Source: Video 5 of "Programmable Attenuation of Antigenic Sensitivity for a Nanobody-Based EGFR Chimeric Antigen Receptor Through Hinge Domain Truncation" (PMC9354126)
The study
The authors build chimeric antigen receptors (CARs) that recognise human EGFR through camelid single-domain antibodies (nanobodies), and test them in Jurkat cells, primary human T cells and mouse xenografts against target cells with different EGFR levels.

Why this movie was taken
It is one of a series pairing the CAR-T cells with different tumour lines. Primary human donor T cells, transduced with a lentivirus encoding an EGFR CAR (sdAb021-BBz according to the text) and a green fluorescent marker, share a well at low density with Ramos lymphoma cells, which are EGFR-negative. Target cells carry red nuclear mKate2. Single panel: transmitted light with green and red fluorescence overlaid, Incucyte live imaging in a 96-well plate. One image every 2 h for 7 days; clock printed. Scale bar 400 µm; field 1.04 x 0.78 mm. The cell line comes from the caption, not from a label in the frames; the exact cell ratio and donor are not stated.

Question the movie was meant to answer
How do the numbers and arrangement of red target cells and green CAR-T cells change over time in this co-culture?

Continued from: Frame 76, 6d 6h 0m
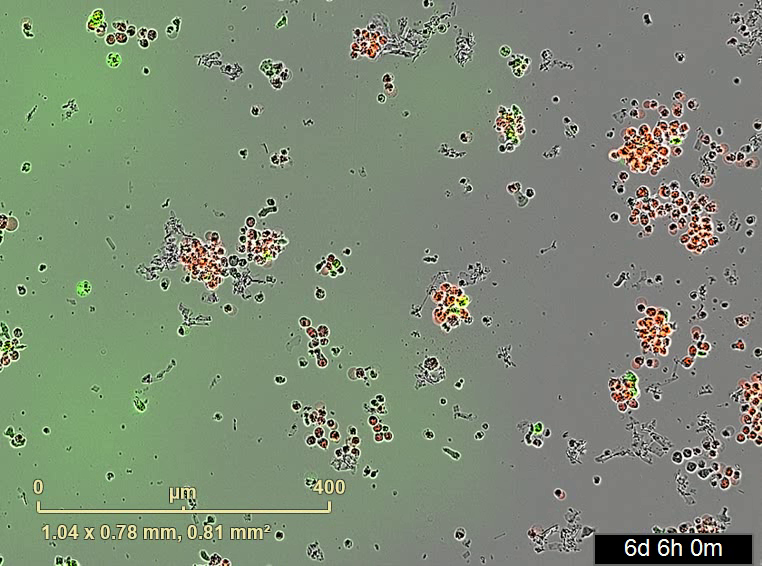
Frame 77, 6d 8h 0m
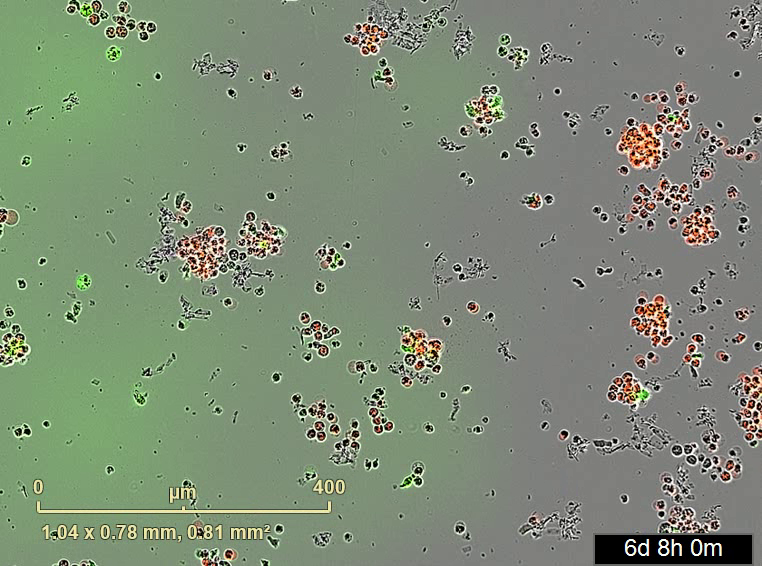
The T cells may now be moving whole Ramos clusters without dispersing or clearing them. The central colony, with marked cells in it, shifts about 85 µm down and left off the debris it had rested on. The CAR-rich upper-middle group moves about 40 µm, almost straight left, rounding from a column into a ball flanked by marked cells. Most debris across the field stays put, and the two distances and directions differ, so uniform flow is unlikely. Crawling lymphocytes could tow weakly anchored cells this far in 2 h, a mean of about 0.7 µm/min for the faster cluster, but local currents remain possible. The moved central colony keeps labelled nuclei; the upper-middle targets are still dim, leaving slow killing open.

The largest colony, a loose sheet at 6d 6h, packs into a dense ball, while a marked cell sits among a looser group of labelled Ramos cells at its upper right. The pair of clusters below separates, the lower one tightening. This again looks like reversible adhesion rather than division or death. The small lower-right colony keeps its targets as its marked cell moves to its lower right edge.

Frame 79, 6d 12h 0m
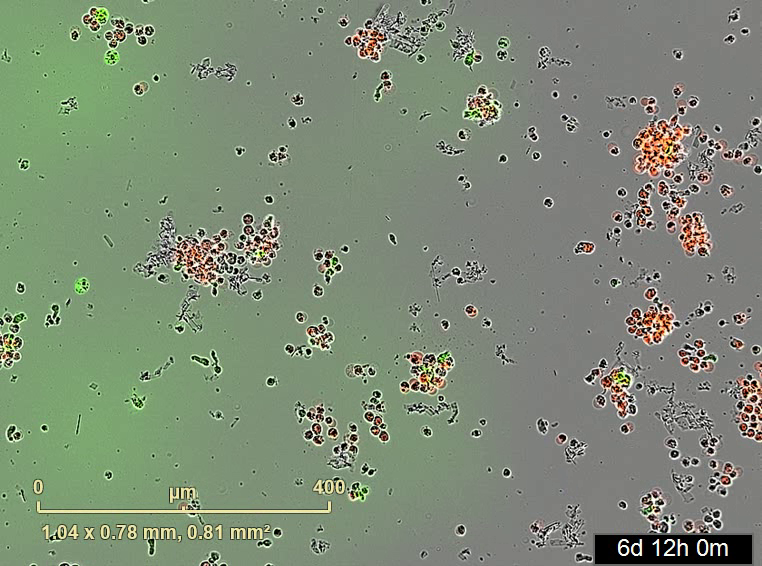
The CAR-marked T cells keep working through Ramos clusters that stay labelled, and the small lower-right colony shows the sequence best. Its edge-bound marked cell lies within a compact ball at 6d 10h; by 6d 12h the ball has opened, with marked signal on top and several mKate2-positive targets trailing below. Close contact again loosens adhesion without obvious rapid killing.

The largest colony grows by merger: the looser group at its upper right, with its marked cell, is drawn in by 6d 12h, too quickly for division to explain most of the gain. Another labelled group gathers to its south.

The central colony slides about 35 µm further, mostly down, by 6d 10h and then moves back only slightly. Debris beneath it shifts too, while marked signal crosses from upper left to lower right and then upper right. T-cell crawling could be dragging both, though local flow remains possible.

The upper-middle colony keeps some dim targets. A swollen, pale body attached to a Ramos cell at the left edge disappears after 6d 10h together with its neighbours, so it more probably left view than died.

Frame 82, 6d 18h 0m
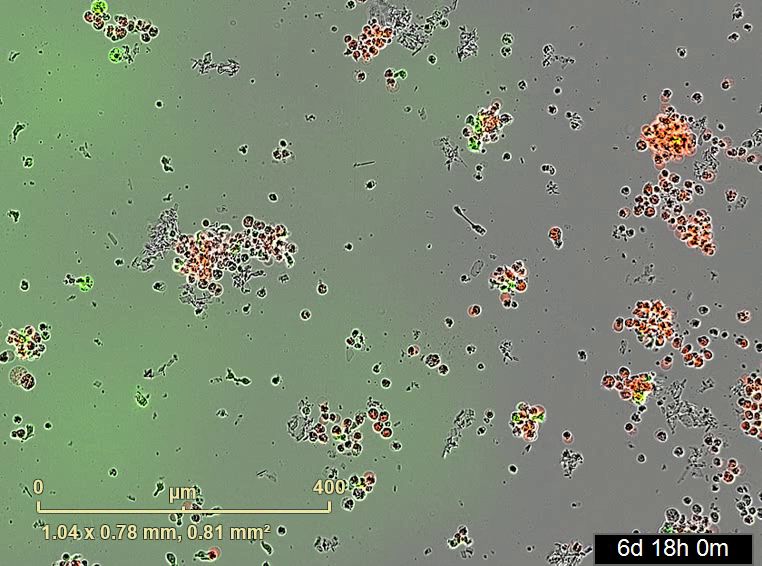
The CAR-marked T cells and Ramos cells are now swapping partners over longer distances, and the targets still keep their label. The central colony holds its place at 6d 14h and is gone from it by 6d 16h, when a mixed mass with strong CAR-marker signal appears in the lower-central group about 140 µm away. By 6d 18h that group is looser, and a compact cluster with marked cells stands well to its right. Either could be the relocated colony, carried by T-cell crawling or a current, but two-hour sampling cannot link them.

Another small Ramos group acquires a marked cell by 6d 16h and rounds into a ball with labelled targets. Nearby, an unlabelled cell stretches into a dumbbell, probably a crawling T cell.

The middle right-hand colony opens and recompacts while marked cells change sides, without evident clearance. A Ramos cell with a large, pale, granular bleb comes into view at the left edge from 6d 16h, beside a colony that holds marked cells. It is probably dying. It lies about 200 µm below the swollen body seen there before, so it may well be a different cell, and no cause of death can be read from its surroundings.

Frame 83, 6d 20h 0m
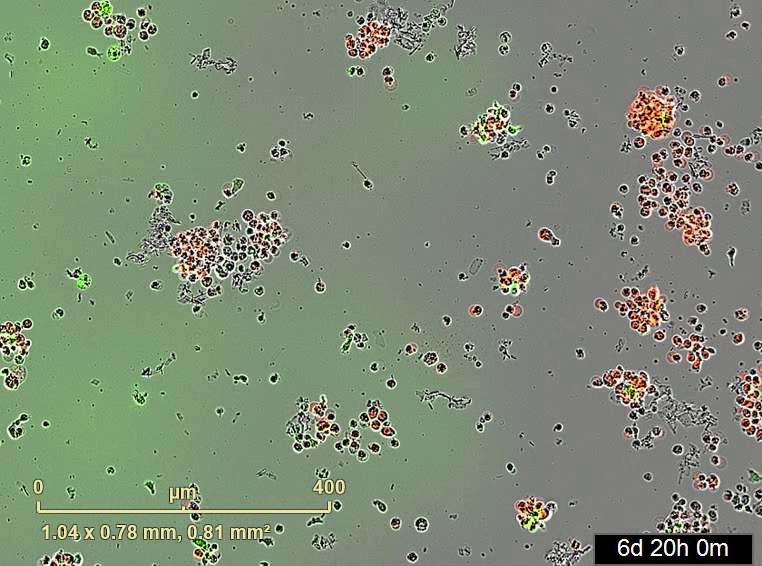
The CAR-marked T cells are probably still hauling intact Ramos clusters about, and contact still does not visibly clear them. The compact mixed ball that stood right of the lower-central group is gone from its place, and one of similar size and marker content lies about 125 µm below. If it is the same ball, it moved at roughly 1 µm/min, well within reach of crawling lymphocytes. Debris to its left apparently moved up instead, arguing against one uniform current, though not local drift. The smaller marked group beneath the lower-central colony has also left its place, so its targets' fate is unknown.

The largest colony rounds into a tight ball and shifts about 40 µm up and left, its marked cell still inside and its nuclei brightly labelled. Single Ramos cells now lie between it and the cluster below, probably stragglers or cells spreading upward.

In the upper-middle colony, a marked cell now protrudes to the right, while some dim targets persist; slow killing there remains unresolved.

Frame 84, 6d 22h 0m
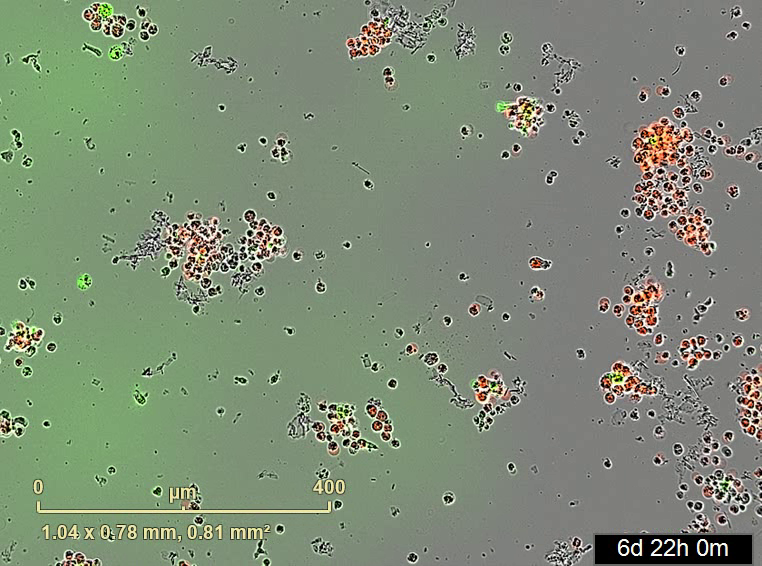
The CAR-marked T cells and Ramos clusters are still exchanging partners, and surviving targets still carry mKate2. Two small mixed balls, one in the middle and the other near the lower edge, leave their places, while a single mixed cluster appears between them, about 150 to 180 µm from either. One may have travelled or the two may have partly merged. The missing targets' fate is unknown, so this is not evidence of killing.

Marked cells now sit inside the lower-central Ramos group, just as a small marked group above it disappears. Crawling about 100 µm to join it is plausible in 2 h, and the targets remain labelled.

The largest colony opens and shifts back about 40 µm, rejoining the cluster below with its marked cell still inside, so its rounding at 6d 20h was reversible. The upper-middle colony shifts about 45 µm right, with a marked cell now projecting from the opposite side and several targets still labelled. Neither net growth nor clearance can be separated from this movement.

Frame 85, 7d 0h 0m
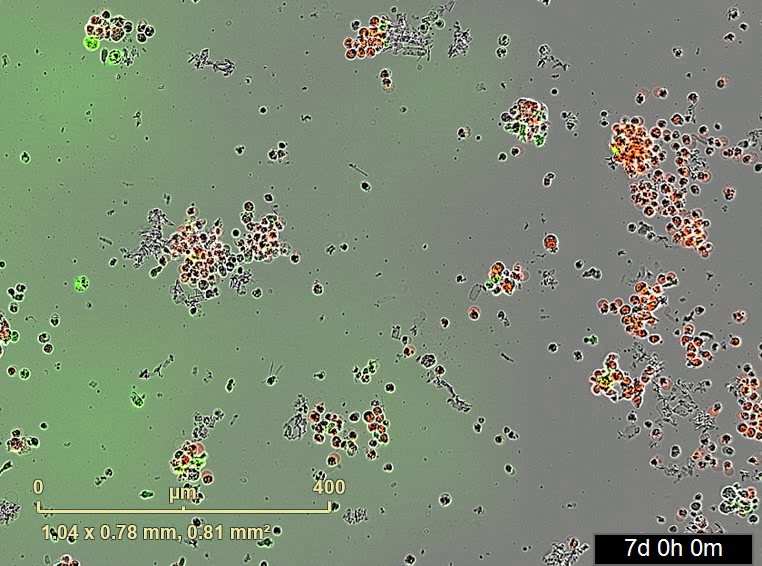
The system ends the week with Ramos cells abundant and CAR-marked T cells still moving among them without clearing them. The largest colony shifts about 30 µm left as a dense ball and its marked cell goes from inside to the leading edge, as if towing it, though a current could do the same. It leaves loose mKate2-positive cells behind, so contact again ends in separation rather than visible death.

The mixed cluster in the lower middle leaves its place while a similar one appears about 150 µm above, still labelled; another appears at lower left, of untraced origin. Marked cells in the upper-middle colony gather along its lower side, exposing several brighter targets, which weakens the case for slow killing there.

Roughly three dozen Ramos cells have become about 280 or more, since stacked cells hide one another. That is about half as many again as at 4d 14h, so net accumulation continued beneath the rearrangement, though more slowly. CAR-marked cells doubled or more in the first two days and then stopped increasing. The outcome fits absent EGFR. Without a Ramos-only well, slow killing and the cause of the later slowdown remain unresolved.

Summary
Ramos B-lymphoma cells multiplied despite repeated contact with EGFR CAR-T cells, as expected if the CAR finds no antigen to trigger killing. From 0d to 2d 18h, roughly three dozen mKate2-positive cells became 120 to 130. Daughters stayed together, so single cells grew into scattered colonies. Growth then slowed, reaching about 190 to 210 by 4d 14h, when overlap made counts approximate, and about 280 or more by 7d.

CAR-marked T cells rose from about a dozen to about thirty in the first two days and then stopped increasing, while their marker signal declined. They polarised by 22h, converged on colonies from about 3d, and moved between them thereafter. One Ramos cell divided next to a CAR cell at 0d 22h to 1d 0h; both daughters stayed labelled through about 12 h of contact, and one divided again by 2d 2h after the CAR cell had moved off. Most contacted colonies persisted. From 4d 20h, colonies merged, split and relocated within single 2 h intervals, probably through weak adhesion combined with T-cell crawling or drift, which hid much of the further growth. At 7d, large labelled colonies remained, some containing CAR cells. Occasional Ramos cells swelled or died, one by ballooning and losing a large bleb between 4d 8h and 4d 14h, without a consistent link to CAR-cell contact.

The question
The movie answers this largely. Ramos numbers rose about five- to sixfold by 4d 14h and roughly eightfold by 7d, and cells went from scattered singles (0d 0h) to colonies (4d 14h). Later colonies rearranged without general clearance (5d 14h, 6d 8h, 7d 0h). CAR-marked cells went from mostly isolated to often lying in or against colonies, with one early rise to about 2d and none after.

The lack of rapid, widespread killing is clear, and fits absent EGFR. The companion movies point the same way. With Raji lymphoma, targets also grow into large colonies and the marker signal rises early, then falls. With SKOV3, labelled targets are reduced to a third or less of their starting area while marker signal climbs about tenfold or more and CAR cells form dense aggregates; mock T cells leave SKOV3 to fill the field. The early rise here is therefore probably not antigen-driven. Slow or partial killing is not resolved: some T-cell-packed colonies stopped growing, but cells overlap, move in and out of view and are sampled every 2 h. Ramos-only and untransduced T-cell wells with Ramos are still needed.

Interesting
CAR-T cells may tow Ramos clusters. Around 6d 8h two mixed clusters moved about 40 and 85 µm in different directions while most debris stayed put. This could spread tumour cells without killing them. Confidence is low to moderate, since local currents remain possible. Imaging every minute, with Ramos-only wells and actomyosin inhibition of the T cells before mixing, would test it.

CAR-T cells keep associating with antigen-negative colonies, clearly from about 3d 10h. Adhesion, for example LFA-1 to ICAM-1, or native receptors recognising a foreign donor could hold them. The association is fairly certain, its cause unknown. Untransduced and TCR-deleted T cells, LFA-1 blockade, and CD69 and CD107a staining would separate these.

Colonies differ in mKate2 brightness: at 4d 14h some are bright and others faint throughout. Clonally inherited reporter expression could explain this, or focus, stress or early death. Confidence is moderate for the difference and low for its cause. Sorting dim and bright cells, regrowing them without T cells and adding a death dye would show whether mKate2 counts miss live targets.

